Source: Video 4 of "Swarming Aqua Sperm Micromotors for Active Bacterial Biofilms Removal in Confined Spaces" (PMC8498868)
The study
The authors collect sperm from the testes of North African catfish (Clarias gariepinus), which they call Aqua Sperm micromotors or spermbots, add water to start their swimming, and test what they do to biofilms of three bacterial species grown in Petri dishes or silicone tubing.

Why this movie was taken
It is one of three films of sperm applied to biofilm in a dish, here Enterococcus faecalis. Biofilms were grown for 24 h at 37 °C in LB medium, the liquid was removed, sperm suspension was spread over the biofilm and water was added. It is a single view on a Nikon inverted microscope with a 100X objective and a monochrome camera; no fluorescent marker is described for the film. The title, the cartoon of blue cells and a sperm at upper left, and the scale bar are overlays. Scale bar 10 µm. No clock is printed, and the frame interval and the moment of adding sperm or water are not stated.

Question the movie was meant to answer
Does the E. faecalis biofilm layer change while sperm are present, and if so how, where and when?

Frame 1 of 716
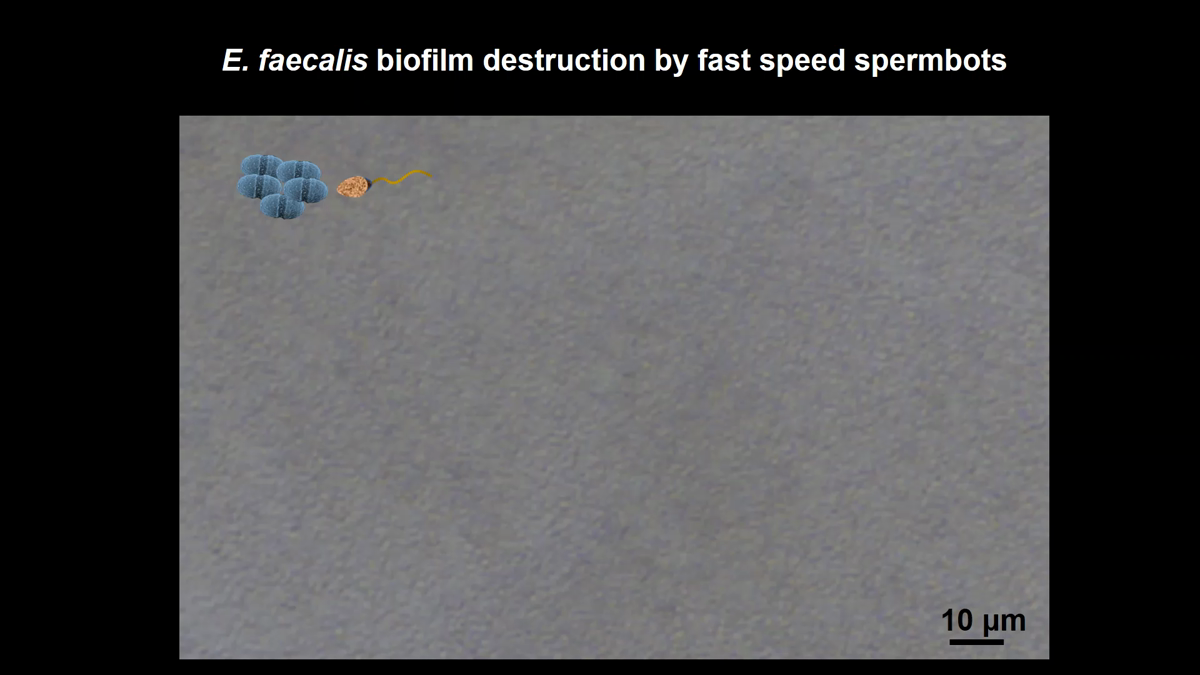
The field holds a 24 h *Enterococcus faecalis* biofilm, which appears here as a continuous, closed layer with no clear gap or detached clump. Its fine grain is about a micrometre in scale, as expected for packed enterococci, although single cells, pairs or chains cannot be resolved with confidence and camera noise may add to the texture. *E. faecalis* is a non-motile, ovoid coccus. In other work, its biofilms are held to surfaces and to neighbouring cells by pili, surface adhesins and a matrix containing extracellular DNA, polysaccharide and protein. The bacteria therefore have little means of moving far unless something breaks those bonds.

The second partner is catfish sperm. In freshwater fish, sperm stay quiescent in the testis, and the osmotic drop on entering water triggers flagellar beating, which typically lasts only a minute or so as ATP runs down. The experiment asks whether that brief thrust, through head impacts and flagellar shear, can overcome biofilm cohesion.

No sperm head or flagellum is identifiable yet; sperm may be absent, out of focus or hidden against the low-contrast layer. This intact state is the baseline. Without a sperm-free control in view, any later loss must also be weighed against flow from the added water.

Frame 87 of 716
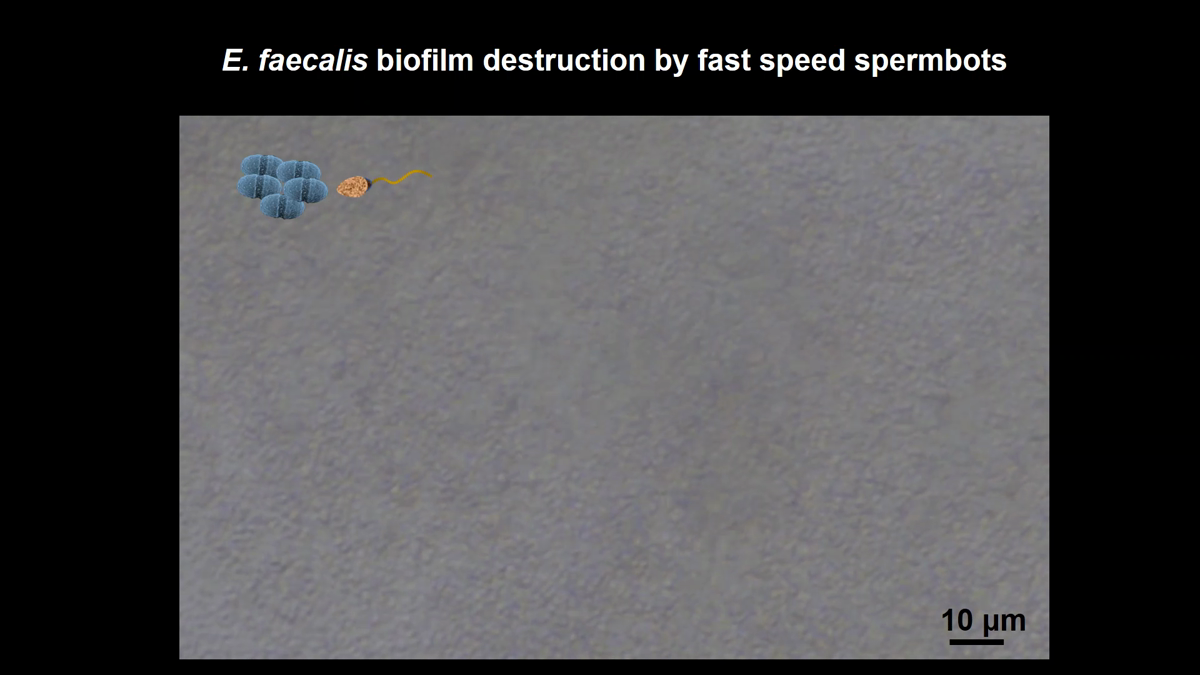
The *E. faecalis* layer starts to slide near the end of this interval, while staying closed. Until about frame 60 its packed cells shift by only 1-2 µm, nearly all together, and keep a recognisable arrangement from frame to frame, as firmly held cocci should. By frame 87 the centre and right side have moved a further 1.5-2 µm toward the right, while the left side has hardly followed. Enterococci do not swim, so this motion is passive, and the difference between sides suggests that the sheet is being sheared rather than the dish simply moving.

The micrometre-scale grain also fades in patches near the centre and upper middle late in the interval. That could be local loosening, but slight defocus or compression of moving, low-contrast grain could also cause it.

No edge, gap or drifting clump appears, so cohesion looks largely intact. No sperm head or beating flagellum can be identified; unseen sperm or flow from the added water could be pulling on the layer.

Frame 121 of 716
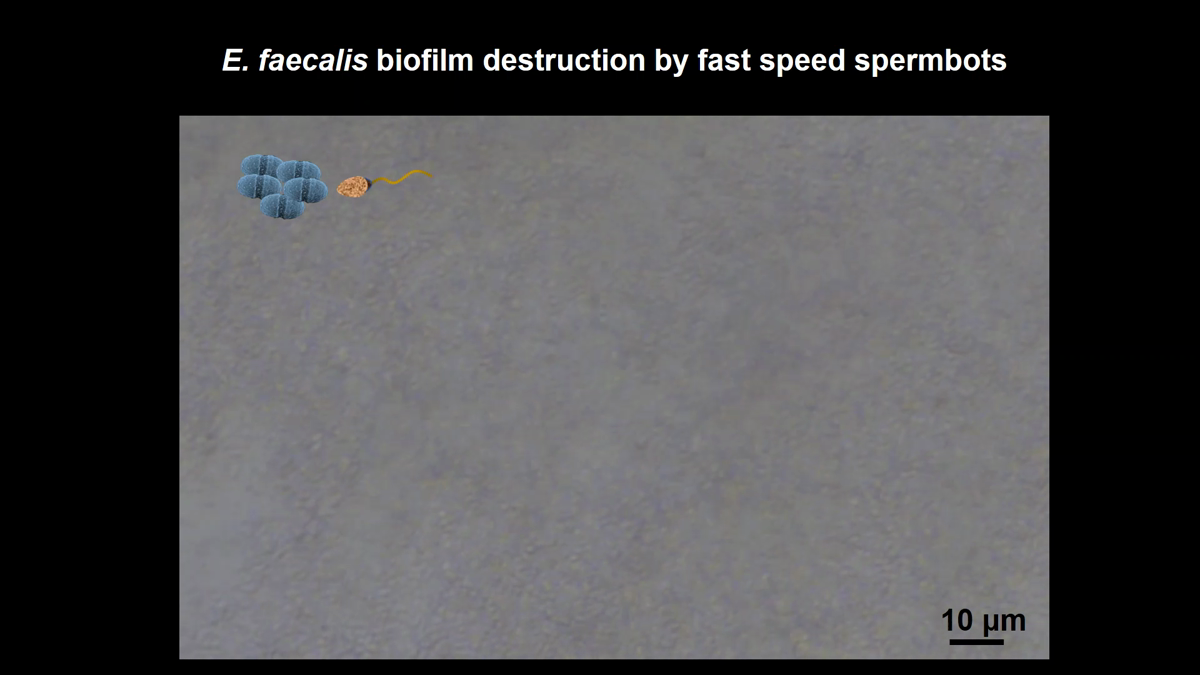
The *E. faecalis* layer keeps sliding and its cells become harder to see, without a tear, border or released clump. The sheet moves about 2.5-3 µm toward the right over these frames, now including its left side, so attachment to the dish is yielding or the upper part of the film is shearing over cells still held below.

The grain of packed cocci, clear until roughly frame 98, fades over most of the field by frames 113-117, including the previously rough upper right, and returns only partly there by frame 121. A broad, partly reversible fade does not suggest stripped bacteria, which would leave gaps with edges. A small focus change would suffice at 100X, and because the fade begins as the sheet speeds up, video compression of moving grain may add to it. Some cells may also be rearranging within the matrix, since the pattern now changes faster between frames than at the start.

No sperm head or flagellum is identifiable, so flagellar thrust and water flow remain equal candidates for the force.

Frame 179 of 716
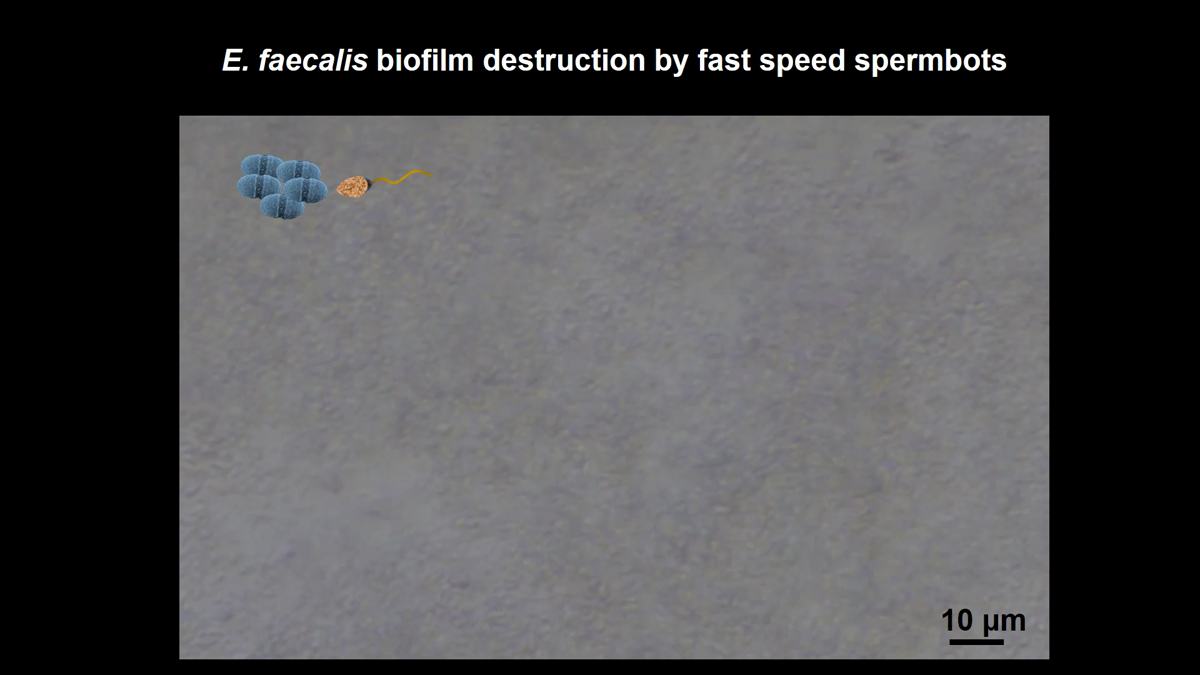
The *E. faecalis* sheet is now being carried along: its packed cells move roughly 10 µm toward the right during this interval, about 5 µm on the left side and 10-17 µm on the right. Non-motile cocci can only be transported like this passively. Because one side outruns the other, a rigid shift of the dish cannot explain it; the film is shearing or stretching, so bonds to the dish, or between layers of cells, are probably giving way even though no gap or freed clump appears.

Smooth patches come and go, with rough texture back in the centre by about frame 140 and another smooth patch there near frame 160. A simple focus shift would not make patches wander, whereas a sliding film would carry them across the field. The arrangement of cells also becomes less recognisable between frames, which fits cocci jostling or tumbling as they move, although compression exaggerates it.

No sperm head or flagellum can be identified, so the movement cannot yet be assigned to swimming rather than water flow.

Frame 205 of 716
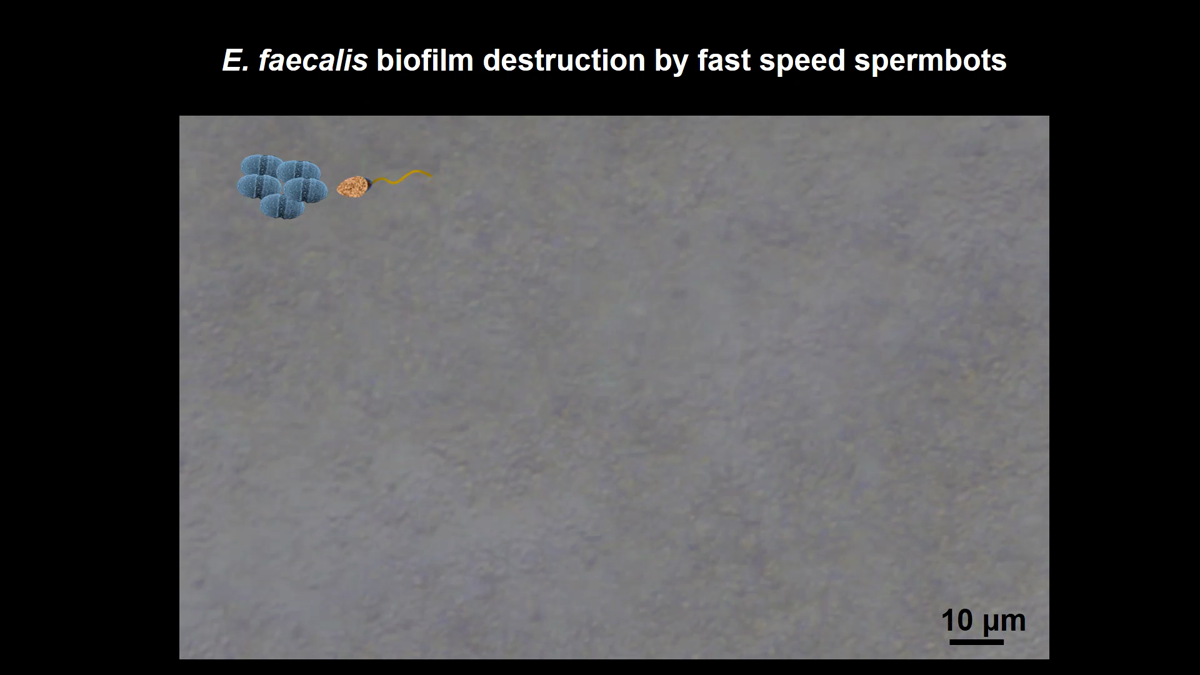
The *E. faecalis* layer is moving at its fastest so far, still without opening into a gap. Cells and darker mottled patches shift about 6-7 µm toward the right in these 26 frames, from about 2-4 µm on the left to 8-11 µm in the centre and right. Enterococci do not swim, so the film is being dragged passively, and its uneven motion argues against the dish moving. Adhesion to the dish, or between upper and lower cells, is therefore probably failing over much of the field, while lateral cohesion keeps the layer closed.

The pattern of cells now changes strongly from one frame to the next, even after the shared shift is allowed for. Cocci may be rotating and rearranging within a softened matrix, or layers may be sliding over one another; compression probably adds to this. Grain also softens on one side between about frames 192 and 201 and partly returns by frame 205, without evidence of bacterial loss.

No sperm head or flagellum is identifiable, so the frames do not show what supplies the drag.

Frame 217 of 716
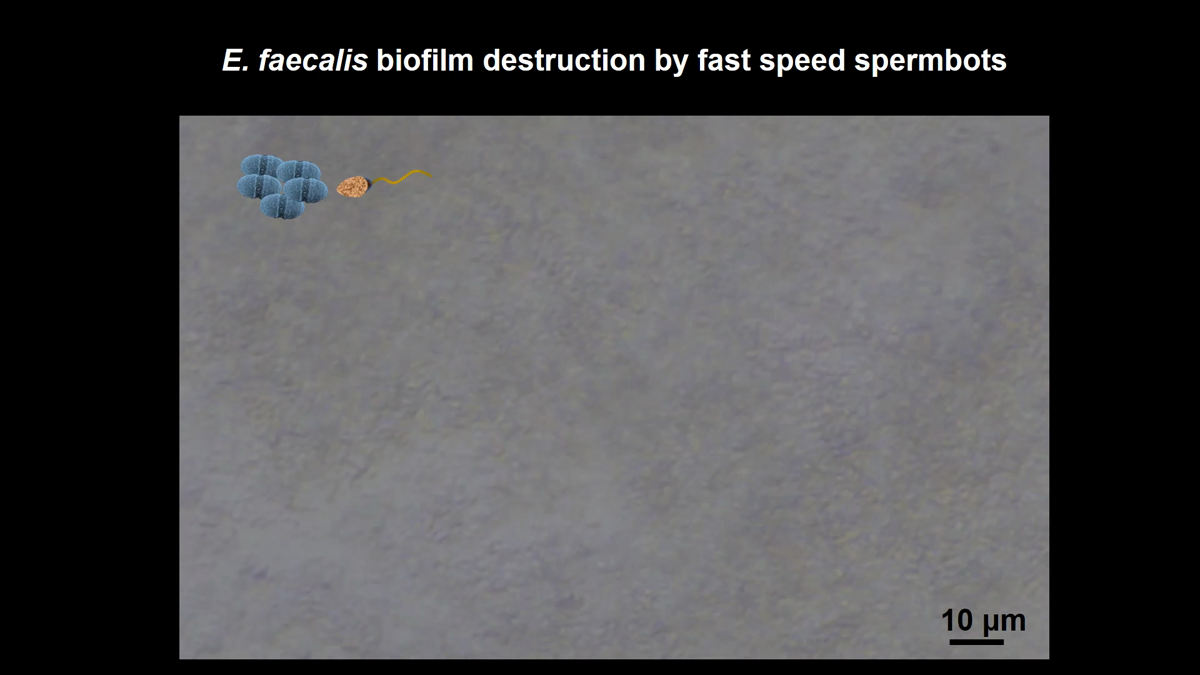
The *E. faecalis* sheet continues to slide, by about 2-3 µm toward the right in only 12 frames, so the sideways shift suggested earlier is supported. The lower left moves least, while the leading tip of the broad paler zone there advances several micrometres toward the centre. That gradient fits a film sheared unevenly, with some cocci still held near the dish and others carried along, and does not fit a rigidly moving dish.

Within the moving centre, the grain of packed cocci still rearranges quickly between frames. Part of this is probably low-contrast flicker, but it coincides with the strongest transport, so cells shifting within a loosened matrix is a reasonable reading.

No border, gap or freed clump appears: the film is being displaced more than dispersed. No sperm head or flagellum is identifiable, so the source of the pull, unseen swimmers or water flow, remains open.

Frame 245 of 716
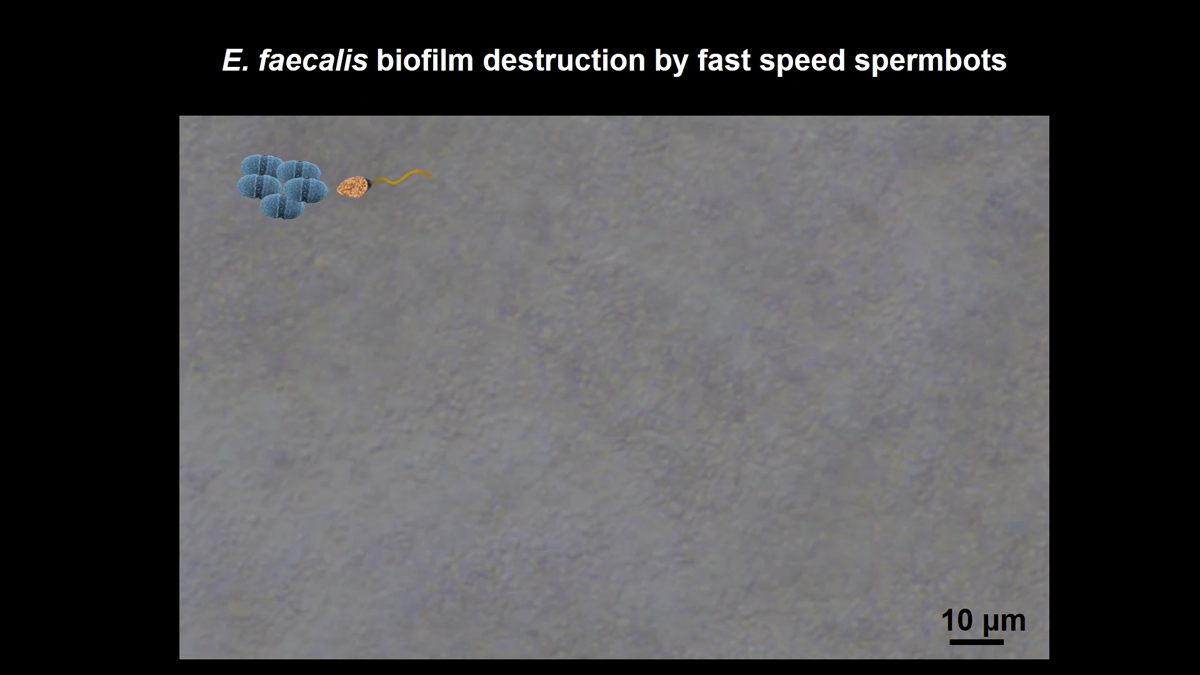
The *E. faecalis* film keeps moving toward the right, by about 4 µm over this interval, but more slowly than before and with its cells becoming easier to make out. Grain that was faint at frame 217 returns on one side of the centre by frames 222-226 and across most of its width by frames 236-245, and part of the broad paler zone in the lower left also shows texture. The pattern of cells is more recognisable from frame to frame than it was around frame 205, so the cocci are probably rearranging less as the drag eases.

The regained grain lies in a film that has itself shifted, so some of the visible cells may have been carried in from the left rather than reappearing in place; better focus or less motion blur would also help. Either way the centre is covered by bacteria, not stripped.

No border, gap or released clump is seen. No sperm head or flagellum is identifiable, so the frames still do not show flagellar loading.

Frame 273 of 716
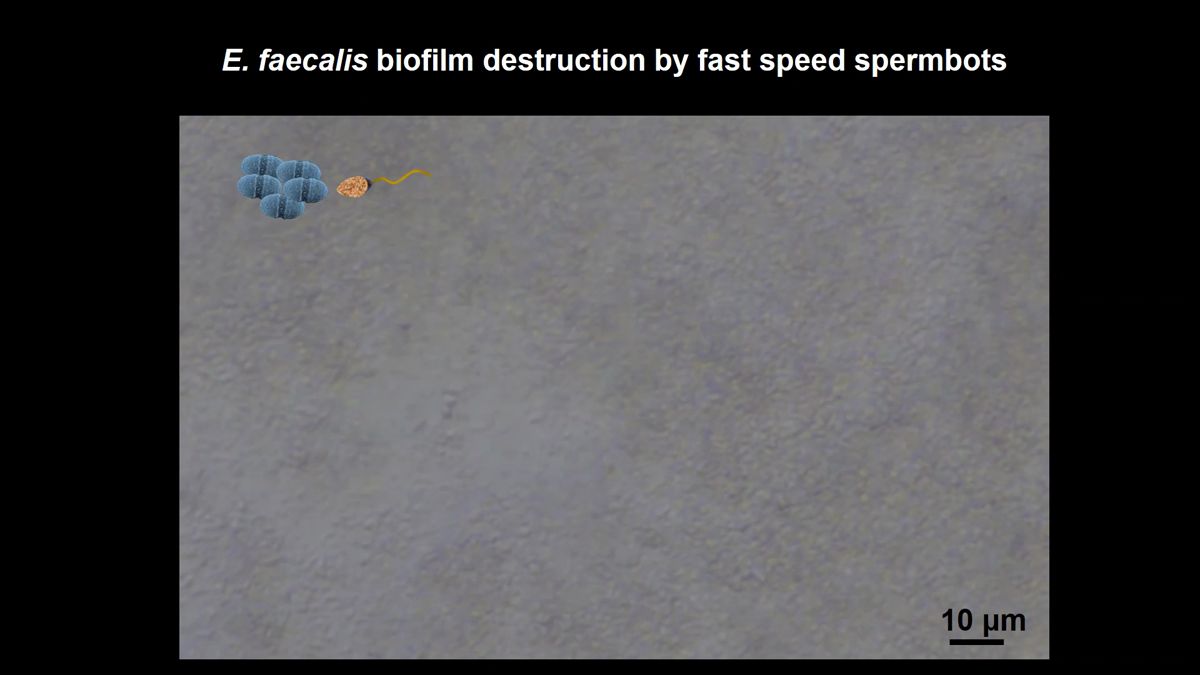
The *E. faecalis* film now shows its best candidate for local thinning. The paler zone already present in the lower left spreads toward the centre: grain there becomes sparse by about frame 259, and through frames 264-273 a smooth, pale core roughly 40 µm across develops, its leading side advancing about 10 µm. Rough texture persists around much of it. A few small dark bodies, including a cluster a few micrometres long, stand out sharply inside, so focus is not simply lost there and the bacteria probably are sparser.

The film is still creeping toward the right, by about 3-5 µm in the centre and less on either side. Uneven sliding of this kind could stretch a soft, matrix-bound layer until it thins, which is probably a better reading than single cocci being plucked away.

The margin stays diffuse, no bare dish is proven and no departing clump can be followed. No sperm head or flagellum is identifiable; out-of-focus sperm or water flow could supply the force.

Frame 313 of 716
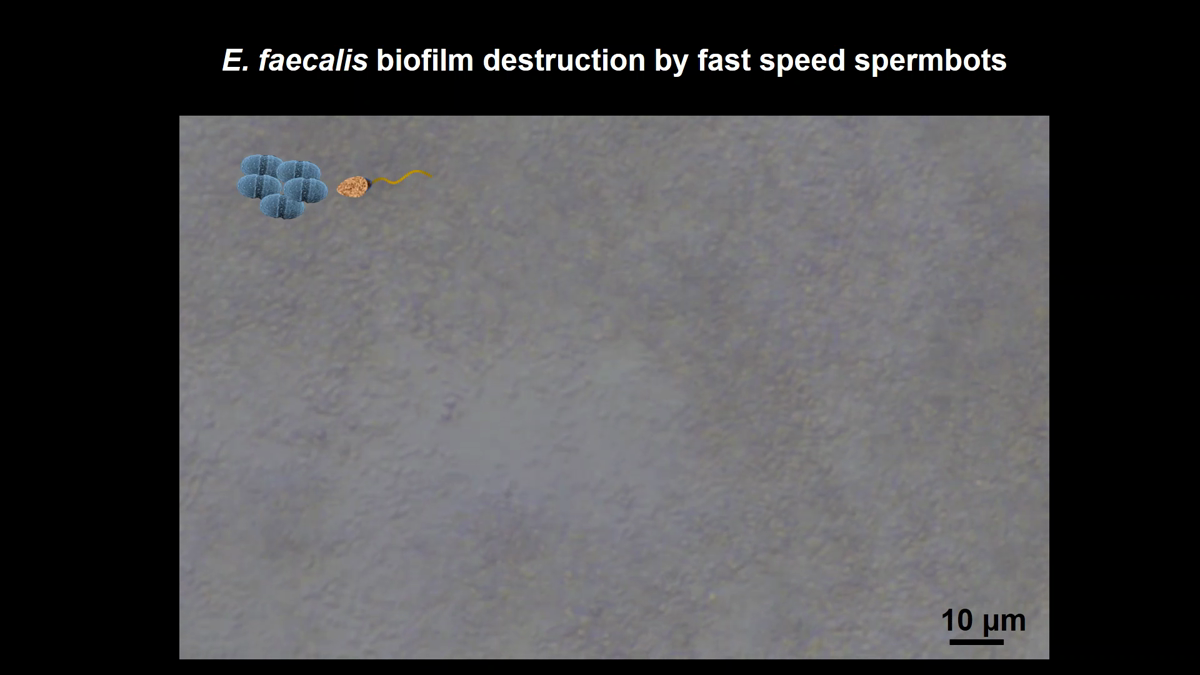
The *E. faecalis* film is probably being stretched across its pale region as well as displaced. The region's leading margin advances about 12 µm, from frame 273 to 313, while the packed cells in the centre and below move roughly 5-10 µm in the same direction. On the trailing side the film has almost stopped, shifting only 0-3 µm. A soft sheet held on one side and pulled on the other should thin between the two, so the pale, sparse area can grow without cocci being plucked off singly.

The small dark cluster near the trailing side stays within about half a micrometre of its place throughout, while cells some 15 µm ahead of it slide on. It is probably a group of firmly attached cocci, marking where adhesion still holds. A fixed speck in the optics is possible from its stillness alone.

No clump separates and no sperm head or flagellum is identifiable, so the pulling force, whether unseen sperm or water flow, remains open.

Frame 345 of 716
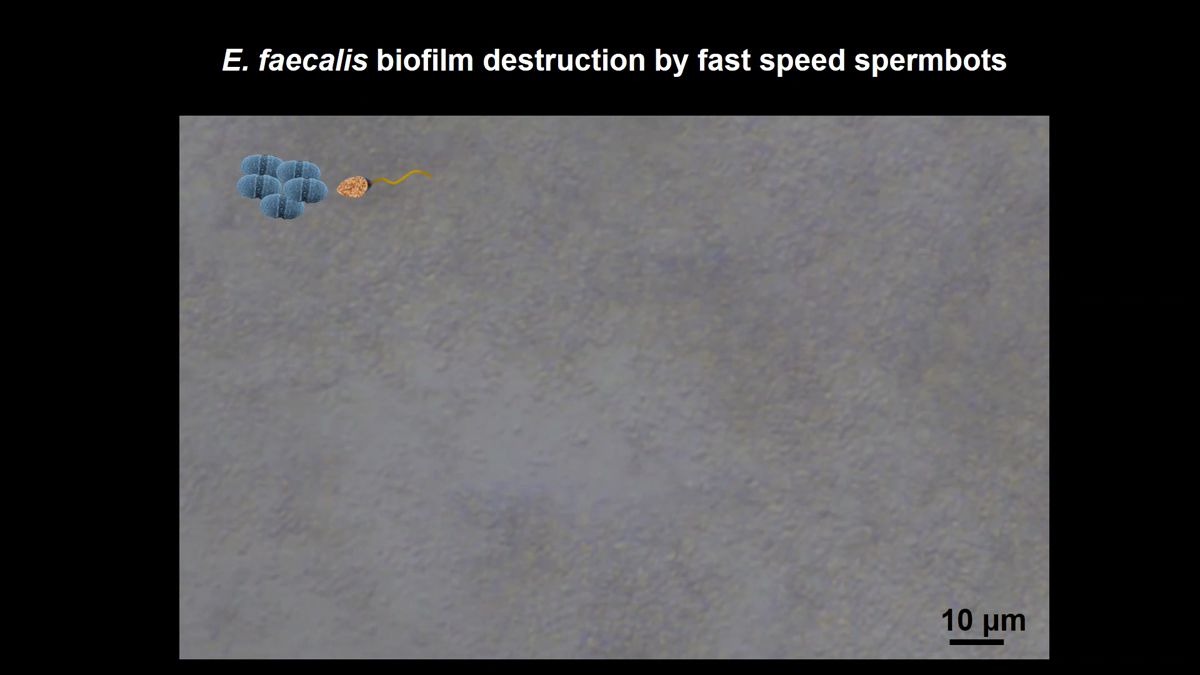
The *E. faecalis* film has nearly stopped on the left and in the centre, where cells creep only 1-2 µm, but its right side is still moving, by about 3-6 µm obliquely toward the upper right. Transport is therefore easing unevenly rather than ending. The pale region's leading margin advances about 5 µm more, less than half its previous shift, while faint grain returns along its upper and leading sides by frames 340-345 and leaves a smaller smooth core. Scattered cocci therefore probably still cover much of it.

The small dark cluster fades at about frames 324-329 and is not recognisable afterwards. A speck in the optics would have stayed, so the cluster was probably biological; it may have detached, been covered by sliding matrix or left the focal plane, and no departing clump is seen.

A viscoelastic film whose load is falling would slow in this way, first where it is best attached, but this is a guess. No sperm head or flagellum is identifiable.

